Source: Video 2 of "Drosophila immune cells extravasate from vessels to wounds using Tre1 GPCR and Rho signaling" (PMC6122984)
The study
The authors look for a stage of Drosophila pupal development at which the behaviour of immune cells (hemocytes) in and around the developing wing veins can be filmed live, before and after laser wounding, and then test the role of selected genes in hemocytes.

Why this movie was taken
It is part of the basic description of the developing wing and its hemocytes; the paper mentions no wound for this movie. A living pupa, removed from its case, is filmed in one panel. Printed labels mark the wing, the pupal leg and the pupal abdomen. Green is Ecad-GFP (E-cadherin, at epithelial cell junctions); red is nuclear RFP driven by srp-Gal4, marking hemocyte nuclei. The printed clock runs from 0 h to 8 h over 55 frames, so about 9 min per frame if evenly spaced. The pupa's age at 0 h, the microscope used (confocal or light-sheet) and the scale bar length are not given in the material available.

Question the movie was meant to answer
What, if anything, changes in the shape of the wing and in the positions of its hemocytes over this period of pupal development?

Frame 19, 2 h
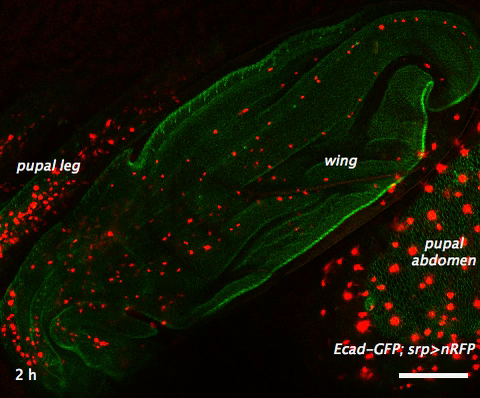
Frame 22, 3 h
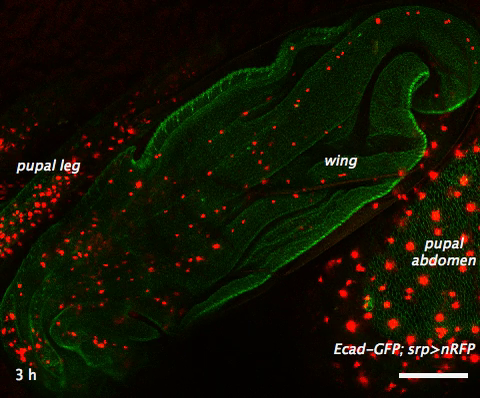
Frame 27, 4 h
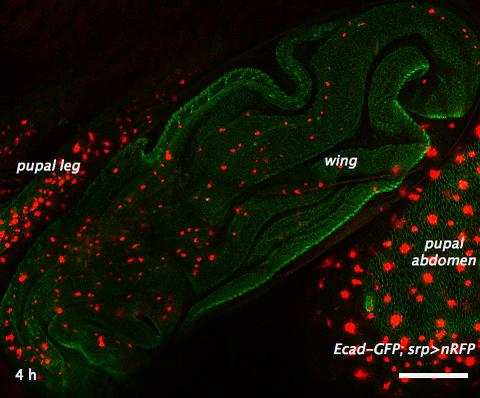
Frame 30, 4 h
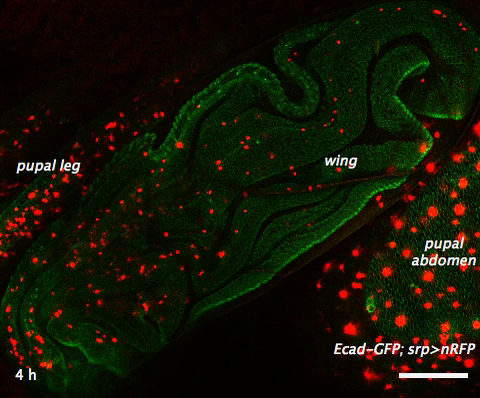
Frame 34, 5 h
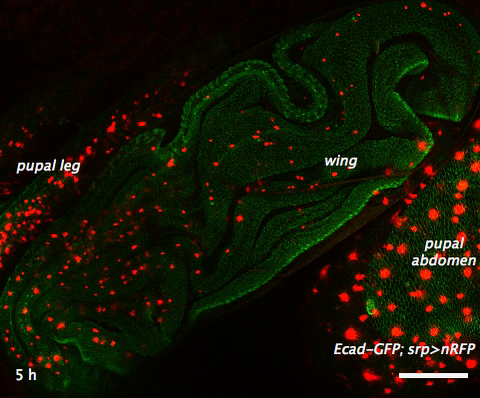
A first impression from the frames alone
Hemocytes look vein-aligned before folding but scattered in the proximal blade afterwards, so intervein space may open without a wound. Seen: in the first 2 h, nuclei in the distal and middle blade lie mostly in single files on long E-cadherin-rich lines. From about 4 h, many nuclei between the L4 groove and the anterior loop no longer fall on an obvious line, although L3 keeps its string. Inference: folding or hemolymph pressure may locally separate the dorsal and ventral sheets, letting hemocytes leave the veins without a wound. Folded veins stacked in projection, or vein lines that are simply harder to see, would look the same. If cells really spread between veins, the stage would matter for any later wound experiment.

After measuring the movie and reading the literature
Blood cells seem scattered because veins fold
As the fly's pupal wing crumples, its blood cells look scattered in single frames, but adding up their positions over time shows most of the wing still has narrow, bent cell paths, while one patch beside a fold stays unclear and most likely contains overlapping veins.

The tests that would settle this, z-sections and a dye in the vein lumen, cannot be run on a flattened movie of one wing. What follows is therefore about paths seen from above.

Between about 2 h and 4 h the wing crumples, and in single frames hemocyte nuclei in the proximal blade stop falling on obvious lines. The first reader saw this correctly, although dim off-line nuclei appear earlier, at frames 10-17, as the L4 line first doubles.

Hemocytes move, so their summed positions draw the channels they use. Before folding they draw L2 to L5 and the posterior crossvein; after folding they again draw narrow curves for L3, distal L4 and the crossvein with L5. Outside one patch, 329 of 361 late detections lie within 4 px of a position used in another frame, against 55% of random points. Relative to random points, matched windows are still looser than before folding (0.45-0.51 against 0.32), with little change in the distance itself; closer packing explains at least part of that.

The patch, about 65 um across between L3 and the groove, is different. There 88 of 105 detections reuse a position, but random points score 78%, and the ratio rises from 0.38 to as much as 0.70. A line test also failed. Confinement in the patch is not shown.

Indirect evidence favours overlap. Half its nuclei are dim against a quarter in post-fold veins, and dim and bright nuclei sit in different places (65% same-class neighbours, 50% if shuffled). A string of nuclei crosses the E-cadherin-dark groove where the crossvein should run. Four sampled intervein areas are nearly empty and patch counts do not climb steadily, although they rise late, as some but not all blade regions do. That dim means deep is inferred.

Other films do not cover this patch. Unwounded folded wings at 75 h show narrow tracks elsewhere, and a wounded wing shows what exit looks like.

The paper already says that folded veins stay discrete on a convoluted path, with rare stray cells and gaps between sheets. It does not discuss the patch. Its figures leave the proximal region unresolved too.

I put folded, overlapping veins at 72% and wound-free spread at 13%. The reader's inference of an opened intervein space is not supported, but for the patch it is not excluded.

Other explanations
(a) Wound-free spread into an opened intervein space, about 13%. For: patch not distinguishable from a cloud by path reuse; late patch rise (4.0 to 6.6); the paper shows gaps between intervein sheets in unwounded wings. Against: one patch beside a fold; intervein samples nearly empty; no steady increase from frame 19; bright/dim segregation.
(b) A few stray cells as the main cause, about 10%. For: the paper reports rare hemocytes outside veins and a single cell leaving in 6.7% of 30 unwounded videos. Against: 2-9 detections per frame in the patch.
(c) Loss of E-cadherin contrast alone, about 4%. Contributes: summed paths recover distal L4 without the green channel, but not the patch.
(d) Drift, frame jump, splice, about 1%: no jump, shift <=0.7 px.
(e) Immobile debris: against, 6 of 96 patch detections reappear within 1.5 px in the next frame, L3 9 of 90, abdomen 223 of 594.

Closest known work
PMC6122984 (source, opened by passages): nearest; same movie, same folding, veins said to remain discrete, rare strays noted; differs in saying nothing on the diffuse patch. What is left as new: only the unexplained patch, with no demonstrated biology. PMC11634967 (opened, passages): folded fly wing before eclosion has open veins and two plates joined by pillars, and hemolymph fills the space between plates at deployment; differs in stage and in following fluid. PMC10897427 (opened, passages): macrophage-like hemocytes between the sheets at 13-24 h APF, before veins close. PMC11856899 (opened, passages): butterfly hemocytes travel along lacunae to wounds; wounded. PMC2925898 (not opened, abstract only): post-eclosion wing maturation.

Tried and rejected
Local-PCA line width did not separate regions. Unequal-window path comparison replaced by matched windows, which weakened the claim. Single-nucleus tracking not attempted: about 4 um/min at 8 min per frame is about 22 px of path, near the spacing of nuclei. Counts show no steady leak. Missing and not runnable: z-sections, lumen dye, basal integrin marker.

